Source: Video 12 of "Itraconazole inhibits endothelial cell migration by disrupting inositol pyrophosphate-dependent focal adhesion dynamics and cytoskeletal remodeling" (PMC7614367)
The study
The authors treat human umbilical vein endothelial cells and mouse embryonic fibroblasts (MEFs) with itraconazole. They examine focal adhesions, the actin cytoskeleton and cell movement, and ask whether IP6K1, the kinase that makes the inositol pyrophosphate 5-InsP7, is involved.

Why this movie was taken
It is one of a set of four (Videos 9-12) comparing wild-type and IP6K1 knockout MEFs, each with the solvent DMSO or with itraconazole. This one is the knockout with itraconazole (3 µM for 24 h). The cells overexpress GFP (green), used here to follow the cell's outline and position; it is not described as marking a particular structure. Single panel, live confocal imaging on a glass-bottom dish. The methods give one picture per minute for 30 min, but this file holds only about 20 distinct images and no printed clock, so its exact time span is unsure. No scale bar is visible in the frames.

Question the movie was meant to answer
How does an itraconazole-treated cell lacking IP6K1 behave over the recording, in its position, outline and edges?

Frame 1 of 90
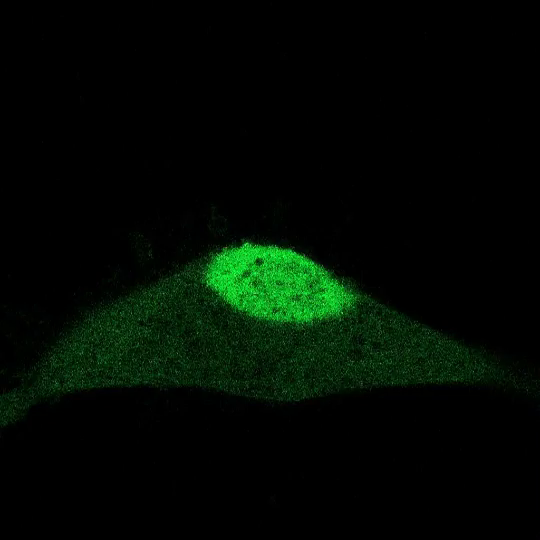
This is a mouse embryonic fibroblast that lacks IP6K1 and has been treated with itraconazole. A fibroblast crawls by pushing out its edge with polymerising actin, gripping the substrate through integrin-based focal adhesions, pulling with actomyosin, and releasing older adhesions. IP6K1 makes 5-InsP7; fibroblasts without it activate FAK and paxillin less, and spread and migrate less (PMC4913618). Itraconazole blocks cholesterol trafficking and proliferation in endothelial cells (PMC6562524). The movie asks how the cell and its edges behave with the drug present and the kinase absent.

The cell spreads as a thin sheet with two opposite arms, one running out of view. A much brighter, lens-shaped body lies off-centre against one long margin. It is probably the thick cell body around the nucleus: its middle is slightly dimmer than its ends, and in the sibling recordings the nucleus is likewise dimmer than the cytoplasm around it. The two clearest GFP-poor spots sit at the border of that dimmer oval, so they are probably vesicles rather than nucleoli. The body outshines the sheet about fourfold, so a second, brighter cell resting against a dim one is a real alternative. The opposite margin forms two shallow inward arcs meeting at a blunt point, as expected of a contractile edge strung between anchored sites, though neither adhesions nor actin are labelled. No broad leading edge is evident; faint loops outside the margin may be small membrane folds.

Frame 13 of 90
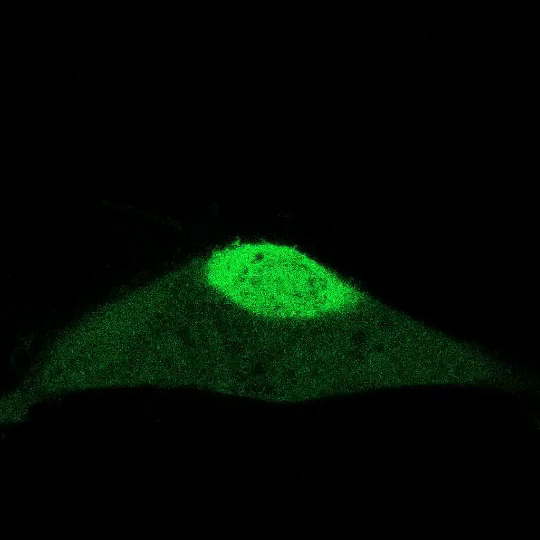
The cell holds its ground: its outline barely moves, and only small patches of membrane are active. The two arms, the paired inward arcs and the blunt point between them keep their positions, so neither net protrusion nor rear release is visible. This probably reflects adhesions bearing a steady balance of actomyosin tension, although the interval holds only two new images, about two minutes at the stated rate, too short for much fibroblast travel.

Tiny projections change along the margin beside the bright body and are clearest now. They are probably short-lived, actin-driven membrane protrusions. The faint loops and tufts outside that margin rearrange from image to image and a thin straight thread appears among them. They could be membrane folds at another height, thin processes of this cell or a dim neighbour; none develops into a broad leading edge.

The bright body hardly moves: its sheet-facing border and its most prominent GFP-poor spot shift by only a few per cent of its length toward the margin it lies on. That could be a slight movement or a small change of focal plane. Nothing here separates the effect of itraconazole from that of losing IP6K1.

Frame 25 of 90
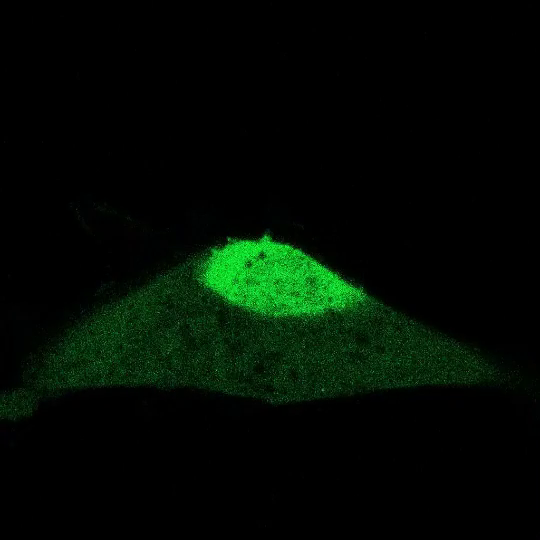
The cell stays anchored while the membrane beside its bright body keeps remodelling. The earlier tiny projections there have given way to a more distinct spike over the middle of the body, with a smaller one next to it. This turnover fits brief bursts of actin assembly and withdrawal, or small blebs; without an actin marker the two cannot be told apart. No projection broadens into a lamellipodium, so this activity moves the cell nowhere.

The paired arcs hold their span, which still suggests firm attachment under tension. The arm that runs out of view begins to look like a separate blunt strip joined to the sheet by a narrower neck, perhaps as the membrane at their junction withdraws. The faint end of the opposite arm dims slightly, which thinning or a small focus change could explain.

The bright body lengthens a little along the margin toward the opposite arm. A second GFP-poor spot beside the first becomes distinct, probably through vesicle movement or refocusing. Dark spots in the cytoplasm near the blunt point also change position. They are probably GFP-excluding vesicles or other organelles, showing that the interior stays mobile while the outline is nearly still.

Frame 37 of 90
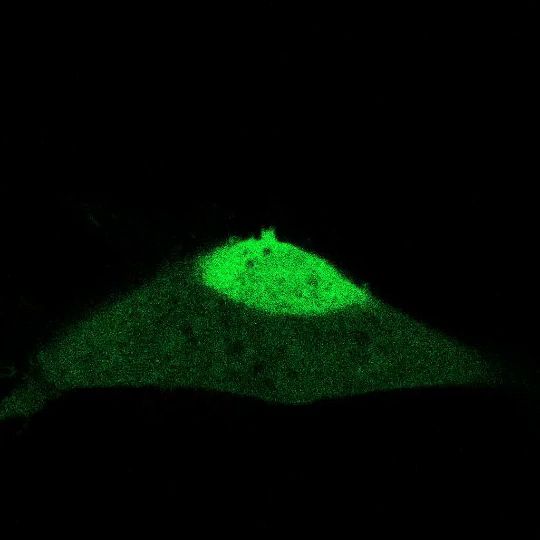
The cell begins to give ground along one side while a membrane projection beside its bright body keeps growing. Where the sheet meets the arm that runs out of view, the free margin draws inward, leaving the arm narrower and more oblique. This supports local withdrawal over a focus change, probably as actomyosin pulls in a weakly held edge between firmer attachments. The arm stays connected, so this is not full rear release.

The spike beside the body lengthens, then widens into a stubby, forked projection, so it persists rather than flickering. Sustained actin assembly would explain this better than a smooth, rounded bleb, but it remains far from a lamellipodium. The projection is as bright as the body it rises from, so it is fed by the thick cytoplasm there, which a nucleus alone could not do.

The blunt point between the arcs becomes broader and rounder, perhaps reflecting a small shift in tension or attachment. The cell as a whole still does not travel.

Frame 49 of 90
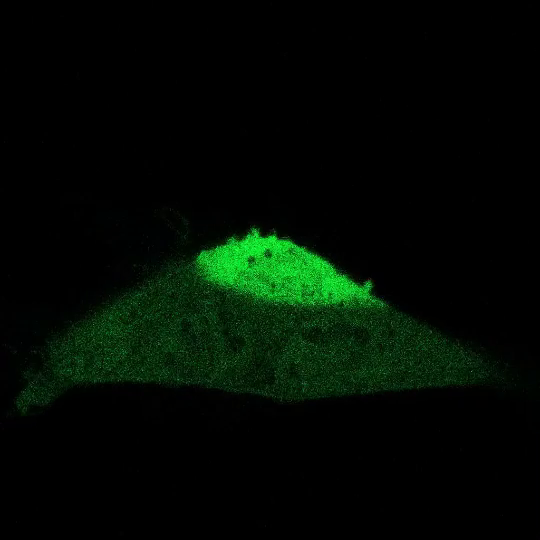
The cell now pulls in the arm that ran out of view: its blunt tip has come into the picture and the arm is shorter. The withdrawal is stepwise, with the tip just inside the picture midway and further in by now. Tip adhesions probably let go or slid under actomyosin tension, making this clearer retraction than the earlier narrowing. The opposite arm does not advance to match, so this is not yet directed travel.

Beside the bright body, the stubby projection breaks up into several short spikes, while another grows steadily from the margin at the body's far end. Protrusion is spreading along this edge, still without a lamellipodium. A faint ring-like fold appears just outside the margin on the retracting side.

The bright body loses about a tenth of its area as its sheet-facing border draws back toward the margin and its tapered end lengthens, while its two main GFP-poor spots barely move. Thick cytoplasm redistributing, or a brighter neighbour changing shape, could explain this; a focus change remains possible. In the sheet just below it, one round GFP-poor spot extends into an elongated patch, perhaps organelles gathering or a deeper structure such as a nucleolus coming into focus.

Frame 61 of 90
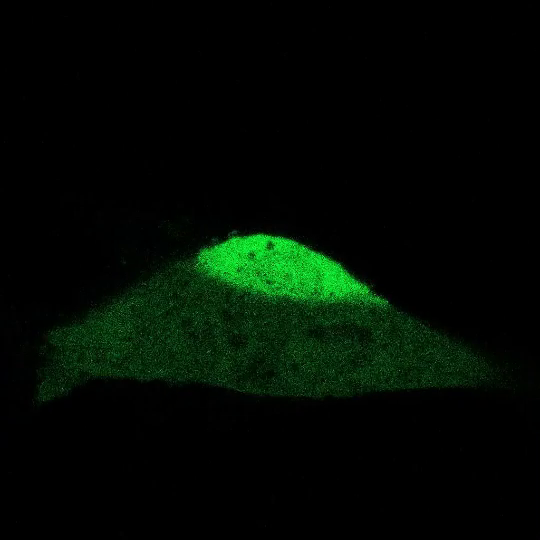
The cell keeps hauling in its retracting arm, whose tip comes further toward the body in small steps and ends blunt. Actomyosin tension pulling against adhesions that slide or let go would explain this. The opposite arm still reaches about as far as before, so the cell is shortening from one end rather than travelling.

Late in the interval, the blunt point between the paired arcs gives way to a broad curve, and the arcs flatten into one gentler edge. The anchor there has probably weakened or released, letting the margin settle under new tension, although adhesions are not labelled.

Protrusion beside the bright body subsides, weakening my idea that it was spreading along this edge. The spike at the far end first shrinks to a stub; the remaining spikes then vanish together, leaving a smooth margin with a dim remnant outside it. Withdrawal of their actin cores is plausible, but the faint ring-like fold and some GFP-poor spots fade at the same time, so a focus shift may exaggerate the sudden loss. The elongated GFP-poor patch below the body persists and darkens slightly, so it is not a passing flicker.

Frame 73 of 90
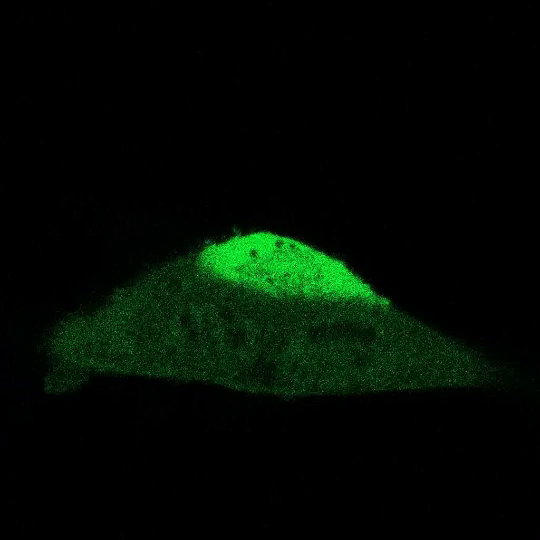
The cell keeps drawing in the same arm, though more slowly, and its end changes form: the slanting tip moves toward the body in two small steps and becomes a short, blunt lobe set off from the lower margin by a notch. The tip adhesions are probably sliding or releasing piecemeal, with the slack membrane gathering into the lobe. The free margin between this arm and the bright body bulges slightly outward, perhaps as the withdrawn cytoplasm spreads there. The opposite arm holds its reach, so shortening remains one-sided and no lamellipodium forms. On the lower margin a faint small point shows again where the blunt point had been, so an attachment there may not have been lost entirely.

Beside the bright body, only a tiny dim spike returns; the bursts of protrusion have not resumed.

The GFP-poor spots in the bright body move apart, one staying put while another, faint midway, reappears further along the margin; a third, glimpsed earlier, shows beyond it. Such independent movement fits vesicles in thick cytoplasm, although refocusing could also reveal different spots.

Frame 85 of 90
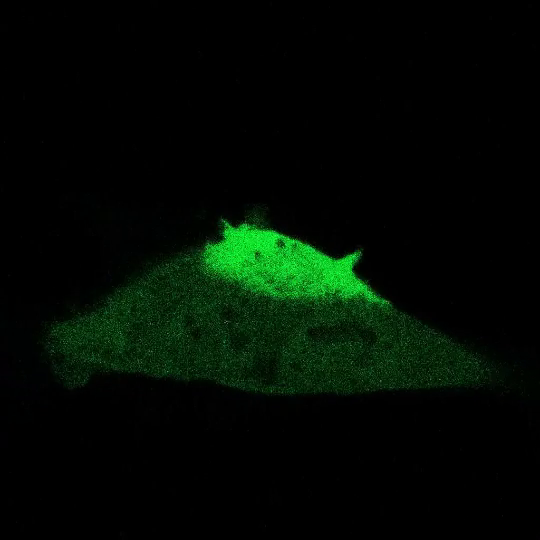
The cell resumes protruding beside its bright body, so the quiet spell I described was a pause. A short projection rises from the smooth margin toward the opposite arm, then lengthens into a broad-based, forked spike. At the other end of the bright body, small tufts sharpen into a spike beside a jagged edge. Both lie close to sites that were active earlier, suggesting that some stretches of cortex restart actin assembly. The angular, forked shapes fit actin-supported protrusions better than smooth blebs. The GFP-poor spots stay recognisable and nearly in place, so refocusing alone is unlikely to explain the growth, though the dim patch beyond the margin may be membrane at another height.

The blunt lobe on the retracting arm rounds up and pulls in slightly, while the sheet's corner just above it holds, so the arm is now almost absorbed into the body. Its remaining attachments are probably yielding to tension. On the lower margin the small point sharpens midway and then flattens again, as if a weak attachment briefly held and let go. The opposite arm barely changes and no lamellipodium forms: protrusion stays local, without carrying the cell body forward.

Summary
A fibroblast crawls by coupling actin-driven protrusion to adhesion turnover and actomyosin contraction. This IP6K1-knockout cell, treated with itraconazole, kept its edge active but pulled in one end without building a lamellipodium. The file holds 15 different images, each repeated for six frames; at the stated one image per minute it spans about 14 minutes.

In frames 1-25 the cell stayed spread between two arms, with small projections turning over beside its bright body. By frames 37-49 one arm narrowed and its tip retracted into view. By frame 61 the paired arcs relaxed into a gentle curve and the projections had vanished. Retraction then slowed, and in frames 73-85 the arm became a rounded lobe while forked spikes grew again beside the bright body. Adhesions giving way under tension probably explain the retraction.

Across the whole movie, the bright body lengthened by about a quarter along its margin. Its GFP-poor spots crept 15-20% of its starting length toward that margin and away from the retracting arm.

The bright body is not simply the nucleus. It carries spikes and has a dimmer oval inside. It is probably the thick cell body, but it is about four times brighter than the sheet, and a second, brighter cell lying against a dim one cannot be excluded. In that case the spikes and the arm belong to different cells.

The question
The spread sheet stays largely in place while changing shape. One arm shortens (frames 37-85), the opposite arm only dims or shortens slightly at its faint end, and the paired arcs smooth into one edge (by frame 61), where a small point briefly returns around frame 79. Small spikes form, disappear and return beside the bright body (frames 25, 49, 61, 85). The area in view ends within about 4% of its start, and no leading edge carries the cell forward.

The movie answers the descriptive question clearly for outline and edges, and partly for position, because an arm begins out of view and there is no scale or printed clock. It cannot show what itraconazole or IP6K1 loss contributes. In the sibling recordings the wild-type DMSO cell carries a broad ruffling lamella, whereas the knockout DMSO cell has none and loses about a fifth of its area. The missing leading edge therefore need not come from the drug, but one cell per condition cannot settle this.

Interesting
First, protrusion returns close to earlier sites beside the bright body (frames 25, 49, 85). These stretches may retain actin regulators or lie beside thick cytoplasm that supplies material. I am fairly sure of the recurrence, but not its cause. LifeAct and membrane imaging in z-stacks would separate spikes from blebs, focus changes and a second cell.

Second, the bright body creeps toward that margin as the opposite lower edge loses its point and one arm retracts (frames 1, 49, 85). Unequal tension may reposition the nucleus and its surrounding cytoplasm; if the body is a second cell, it may simply be moving along its neighbour. I am moderately sure of movement; the far arm's lower edge does not shift with it, so simple stage drift is unlikely. A nuclear dye would count the nuclei, and a paxillin marker and myosin inhibition would test the tension idea.

Third, a round GFP-poor spot in the sheet below the bright body grows into a lasting elongated patch (frames 37-85). It could be clustered organelles or enlarged endosomes: itraconazole traps cholesterol in late endosomes and lysosomes of endothelial cells (PMC6562524), and loss of IP6K1 disturbs dynein-driven endosomal sorting (PMC5095903). It could instead be a nucleolus of a nucleus in the sheet; the knockout DMSO cell shows similar elongated GFP-poor patches inside its nucleus. I am sure of the patch but not its identity. LAMP1, filipin and nuclear staining with DMSO controls would help.

